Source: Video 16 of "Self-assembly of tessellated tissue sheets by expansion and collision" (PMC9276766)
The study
The authors pattern flat epithelial cell sheets of chosen shape, size and position using silicone stencils on collagen IV-coated plastic dishes. They remove the stencils and film what happens over days, to learn how neighbouring tissues interact. They use sheets of a single cell type and pairs of different cell types.

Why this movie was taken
It belongs to the part on pairs of different cell types. The rectangular strip on the left is MCF10A (benign human mammary epithelial cells); the circle on its right is MCF7 (malignant, non-invasive human breast cancer cells). No drug treatment is mentioned. Single greyscale panel that looks like phase contrast, with no colour marker visible; the uniform black area at the start is outside the tissues and appears to be masked. The printed clock runs from 0 to 143 h over 144 frames, so about 1 h per frame. Scale bar 1000 µm.

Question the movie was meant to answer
When sheets of two different cell types and shapes are placed side by side and left free, how do the outline of each and the relation between them change over time?

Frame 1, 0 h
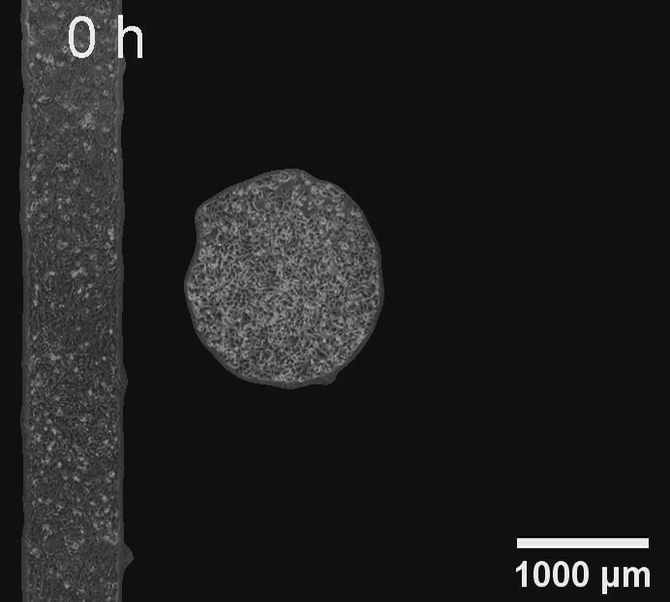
Two human mammary epithelia have just lost the stencil that confined them and now have free edges facing bare collagen IV. In epithelia generally, such an edge prompts border cells to extend lamellipodia, grip the matrix through integrins and crawl outward, pulling followers through E-cadherin junctions while division supplies more cells. The two partners should do this differently: MCF10A cells usually migrate as a fast collective sheet, whereas in other work MCF7 discs released from a stencil spread radially at only about 1.6-3.8 µm/h and lack the contractile actomyosin ring seen around MDCK sheets (PMC4831833). The experiment asks how each sheet's outline changes as it spreads, and what happens if they meet: whether one stops, displaces, mixes with or surrounds the other.

At this point neither tissue has visibly advanced. The MCF10A strip, roughly 0.75 mm wide, keeps nearly straight sides with only a few small bulges, which could be early leader-cell outgrowths or patterning flaws. The MCF7 disc, about 1.5 by 1.65 mm, is densely packed, its cell borders strongly refractile in the phase-like contrast, probably because the cells are tall and crowded; a few looser patches lie near its upper rim. Its side facing the strip carries a shallow notch, probably inherited from seeding. About 0.5 mm of cell-free substrate separates the sheets, so any influence between them now would have to be indirect, through secreted factors for instance.

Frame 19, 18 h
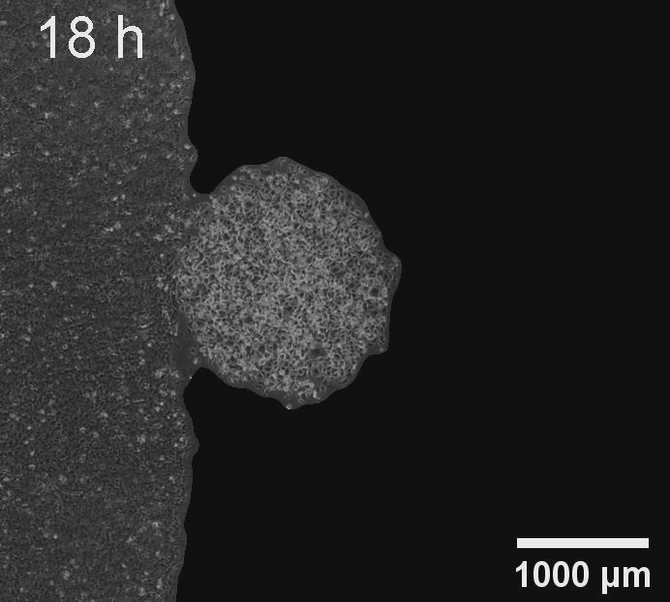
The MCF10A sheet has crossed the gap by collective migration and is now in contact with the MCF7 disc. Its free edge advances about 0.5 mm in 18 h, at roughly 20 µm/h for the first 3 h and near 30 µm/h from about 6 h, as expected if followers behind the border soon join the movement. The strip spreads at a similar pace from its opposite edge, which leaves the field by 7 h, so the advance is release into free space and not attraction to MCF7 alone. Its scalloped front suggests local leader groups pulling against a cohesive edge. The MCF7 tissue grows only about 0.1 mm outward, fills its notch by about 6 h and stays tightly packed, consistent with slow spreading.

The fronts first touch near 12 h, several contacts follow by 15 h, and most of the facing margin is joined by 18 h. Smooth patches at the junctions could be thin lamellae or, at the lower one, bare substrate enclosed by the mask. The textures still meet at a distinct border, with no obvious mixing. Neither sheet has clearly displaced the other yet, while MCF10A's free edges above and below the contact keep advancing.

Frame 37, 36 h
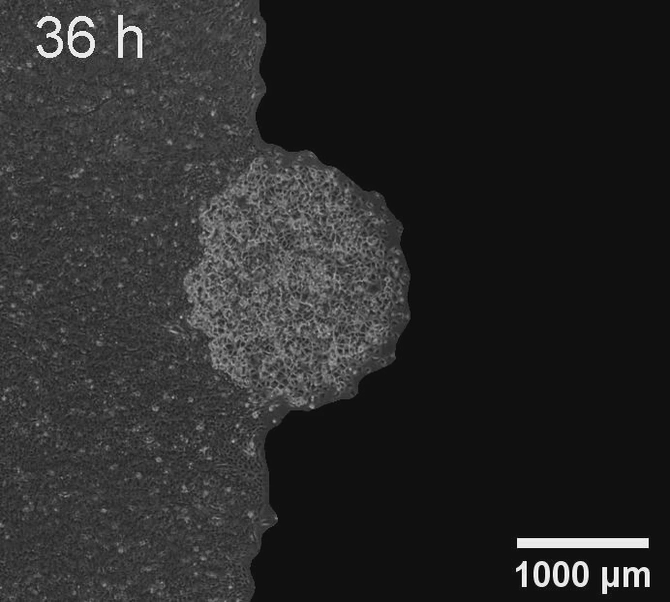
The MCF10A sheet is now flowing around the MCF7 disc and beginning to enclose it. Above and below the disc, its free edges advance another 0.55 mm or so, still near 30 µm/h, while the junctions where the two tissues meet slide along the disc's flanks. At the upper junction, a narrowing inlet is pinched off into a cell-free pocket at 24 h and closes by 26 h. The doubtful lower patch is filled by 21 h, so the facing margin is now sealed.

Contact brakes the MCF10A cells directly behind the shared border: their forward flow falls from about 17 µm/h in the hours around contact to about 4 µm/h, while cells beside the disc keep moving. The border shifts only about 0.05-0.1 mm toward the MCF7 side and becomes scalloped, a sign of slight displacement. Pushing by MCF10A is the likely cause, though MCF7 retraction is possible. MCF7's far edge creeps outward by a similar distance behind thin, lamella-like margins. The disc's interior stays in place, so this is probably MCF7's own spreading, with little push transmitted across the disc. The border stays distinct, with no visible mixing, suggesting that each tissue's cohesion resists intermingling.

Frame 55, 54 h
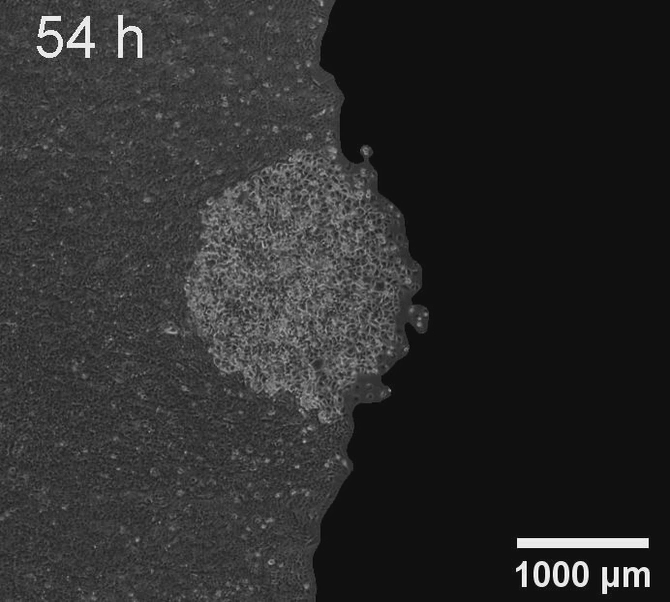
The MCF10A sheet keeps engulfing the MCF7 disc by migrating around it rather than pushing it away. Its free edges advance another 0.5-0.6 mm, and the junctions slide along the flanks until MCF10A covers about two-thirds of the disc's width, up from just over a third. From about 45 h the front runs slightly ahead just below the disc, perhaps because MCF10A crawls along it as a guide or is funnelled past the obstacle.

The earlier displacement has not continued: the facing border is nearly stationary and its scallops have smoothed. MCF10A cells behind it have also stopped, with no measurable forward flow, while cells beside the disc still move at roughly 15-30 µm/h. Rising density against the obstacle is a plausible reason; in other work, compressed MCF10A sheets become immobile (PMC9577106). At the flanks, MCF7's top shifts forward and a pointed tongue forms at the lower junction, probably dragged by MCF10A flow.

MCF7's free margin gains only about 0.1 mm, as thin lobes and fingers extend and partly withdraw. One grows out by 45 h as a small cluster on a neck, and two loop back at 48-49 h to enclose small holes that soon close, so the edge is only loosely held together. The textures still do not visibly mix.

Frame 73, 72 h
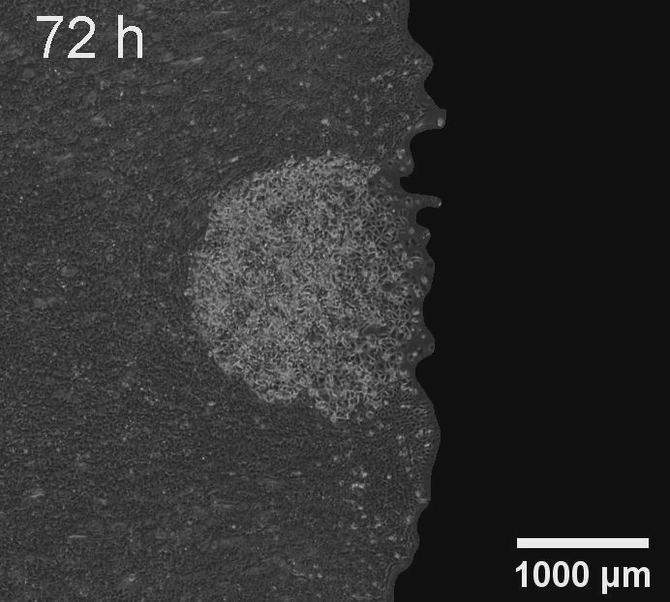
The MCF10A sheet has drawn level with the MCF7 disc's far edge, so the disc is now embedded with only its front exposed. MCF10A speeds up to about 35-40 µm/h over much of its front, gaining 0.55-0.8 mm, and just below the disc it begins to pass MCF7's margin. MCF7's far margin gains only about 0.1 mm, mostly by 60-63 h, then stalls while single fingers extend and retract.

The disc is also being reshaped. Its upper and lower front corners move forward by roughly 0.2 mm, and the former lower tongue broadens into a fuller corner, flattening the leading side. MCF7 cells there look larger and looser than those at the rear, suggesting stretching. Shear from passing MCF10A probably drags the corners along: MCF10A beside them flows at about 14-24 µm/h, the corners at 5-13 µm/h and the middle of the disc hardly at all. MCF7's own spreading may contribute. The rear border shifts little, so bulk pushing remains weak. The free margin shortens from about 1.8 to 1.4 mm, with no visible mixing.

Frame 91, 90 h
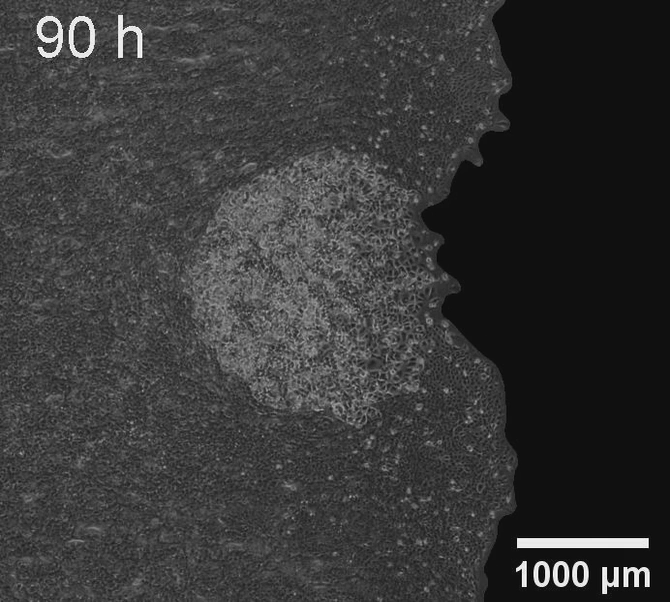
MCF10A is now turning in around the front of the MCF7 disc, so it has begun to close off the disc's exit. Its free edges above and below advance another 0.45-0.65 mm, a little slower than before, and lead MCF7 by about 0.4-0.6 mm, leaving the MCF7 margin in a bay. From about 78 h, MCF10A spreads across the lower front corner, and by 90 h it occupies the substrate ahead of it; the upper side closes in later and less. MCF7's exposed margin shrinks from about 1.4 to 0.8-0.9 mm. It gains only about 0.1 mm as fingers come and go, so faster MCF10A is probably simply claiming the free space first.

The rear border holds still, while the disc's lower tip slides forward about 0.15 mm, supporting drag by passing MCF10A. MCF7's rear half looks finer-grained and denser, its front looser, probably from continued division in confined space behind and stretching ahead. The interface remains distinct, with no obvious mixing.

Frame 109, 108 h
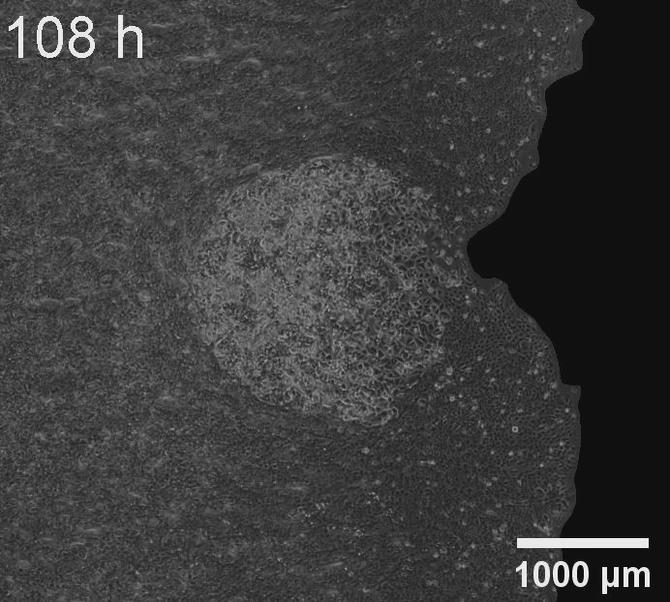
MCF10A has nearly closed around the MCF7 disc, mainly by sweeping across its front from below. The lower flank advances along the disc's front face, straightening the margin between 99 and 102 h, while the upper flank closes in more slowly. MCF7's exposed margin falls from 0.8-0.9 mm to roughly 0.3 mm, where rounded cells on a thin, smooth lamella, probably MCF7, still border the cleft. MCF7 fingers briefly bridge to enclose a cell-free hole at 96 h, which is open again by 97 h, but this does not stop the takeover.

MCF10A's outer front slows, gaining about 0.45-0.6 mm below the disc but only about 0.3-0.45 mm over most of the edge above it, so the cleft narrows and falls further behind the lower flank. Rounded, refractile cells are commoner toward the front than far behind it. Most are gone within an hour or two and many come as pairs, which fits mitosis; a few persist and may be dying.

The disc's front rounds off as its lower tip slides about 0.15 mm forward, again consistent with drag, while its rear border holds. The front MCF7 cells remain looser, and no mixing is evident.

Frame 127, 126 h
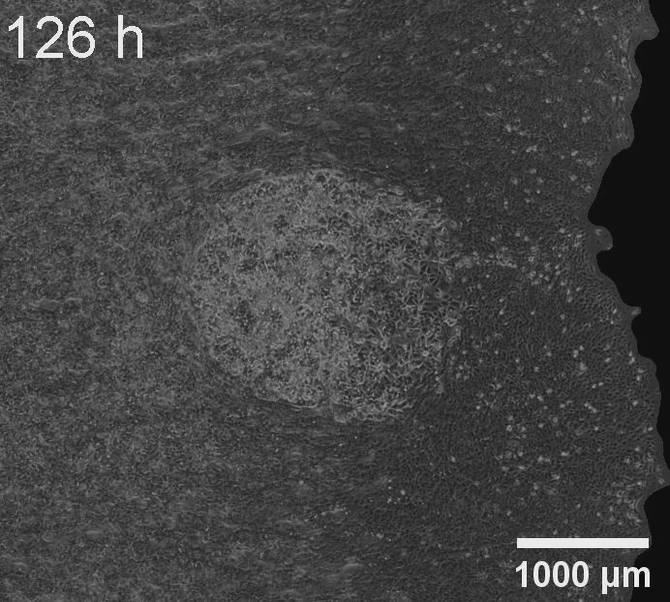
MCF10A has now flowed past the MCF7 disc and rejoined ahead of it, so the disc lies behind the free edge as an island inside the other epithelium. Its flanks meet at the cleft at about 113-115 h, when the last smooth, lamella-like patch in front of the disc gives way to small MCF10A-like cells. The outer fronts speed up again to gain about 0.6-0.7 mm, while the cleft between them advances about 0.9 mm and becomes much shallower, probably because cells converge from both sides, possibly helped by edge tension.

A line of refractile cells marks the seam. A cluster projects from the disc's front by 114 h, a broken row nearly reaches the cleft by 120-123 h, and by 126 h a thin strand about 0.5 mm long remains, with scattered cells beyond. These may be MCF7 cells drawn out by the departing MCF10A, or rounded and extruded MCF10A cells trapped where the flanks converge; without labels I cannot tell. General mixing is not seen.

The disc narrows slightly across the flow and lengthens along it as its top shifts inward and its rear holds. MCF10A above the front corner moves inward as well as forward, consistent with squeezing from that side and forward drag.

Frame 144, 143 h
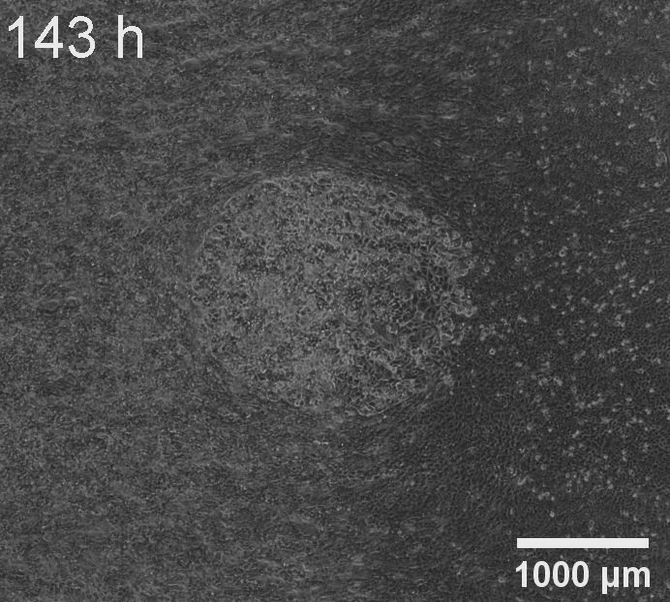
MCF10A now fills every side of the MCF7 disc in view, so engulfment is complete and the disc persists as a cohesive island. The cleft in MCF10A's free edge advances about 0.6 mm by 140 h, slowing from roughly 50 to 30 µm/h as it shallows, then leaves view by 143 h. That slowing fits converging cells, perhaps with edge tension, having driven the earlier catch-up.

The strand ahead of the disc breaks up by 129-132 h into scattered rounded cells, leaving only short projections. The cells do not hold together as an MCF7 stream, so dividing or extruded MCF10A cells are plausible, though detached MCF7 cells cannot be excluded.

The system around the disc has otherwise nearly stopped. MCF10A beside and behind the disc shows almost no flow, and only cells ahead of it still stream forward with the distant edge. MCF7's front bulges forward about 0.1 mm while its rear holds; with little shear left along the flanks, residual pull from the cells ahead or MCF7's own growth is more likely than flank drag. Elongated MCF10A cells aligned along the upper flank are probably a trace of the earlier flow. The disc is now about 2.1 by 1.9 mm. The border stays distinct: the faster epithelium surrounds the slower one with little displacement or visible mixing.

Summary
Two epithelia share one substrate, and their outcome seems set by unequal spreading. MCF10A advances collectively at about 30 µm/h on average, ranging from under 20 to about 40; MCF7 spreads slowly and stays packed. MCF10A crosses the 0.5 mm gap, touches MCF7 near 12 h and seals the facing border by about 26 h. That border then nearly stalls, and by 36 h the MCF10A cells behind it stop flowing, while the unobstructed flanks move past the disc. They draw level with its far edge by 72 h, turn in ahead of it by 90 h, leave about 0.3 mm exposed by 108 h and meet in front at about 113-115 h. The cleft they leave in the free edge catches up and exits by 143 h. MCF7 grows from about 1.5 by 1.65 mm to 2.1 by 1.9 mm, mostly toward the side away from the strip, with little gain in area after about 90 h. Its own spreading, division and, until about 126 h, drag from passing MCF10A probably all contribute. No tissue-wide mixing is visible.

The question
The MCF10A strip becomes a broad sheet that engulfs the MCF7 circle, which persists as a slightly elongated island. The relation passes from separate (0 h) to over a third flanked (36 h), level at the front (72 h), nearly enclosed (108 h) and surrounded (from about 115 h). The rear border shifts by only about 0.1 mm toward MCF7, so MCF10A bypasses MCF7 rather than pushing it away. In the study's companion movie of two facing strips, the same pair's border first moves about 0.05 mm toward MCF7, then retreats about 0.08 mm toward MCF10A by 47 h; no such retreat is seen behind this disc. The movie answers the question of outline clearly for this one pair. It answers mechanism only partly: forces and division are not measured, and without labels, limited mixing or overlap between layers cannot be settled.

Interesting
1. MCF7 becomes polarised, dense at the rear and looser in front (clear from 72 to 108 h, fainter by 143 h). This could mean confined growth behind and stretching ahead. The pattern is fairly sure, its cause is not. Nuclear labels, EdU and traction microscopy, compared with an isolated disc, would test it.

2. MCF10A arrests behind the disc by 36 h, and the still zone later spreads along both flanks while a mobile rim carries the front onward. Crowding could cause this, as compression immobilises MCF10A in other work (PMC9577106). The arrest is sure, its cause is not. Refractile, mostly short-lived rounded cells are commoner in the mobile rim, so I favour division there moderately. Nuclear density maps with phospho-histone H3 and cleaved caspase-3 staining would test both.

3. Scattered cells ahead of the disc follow a transient strand (114-132 h) along the seam where MCF10A's flanks converged. They could be MCF7 cells pulled away by the departing sheet, or MCF10A cells along the seam. Confidence is low. Differently labelled nuclei would identify them; lowering E-cadherin in MCF7 would show whether cohesion limits escape.

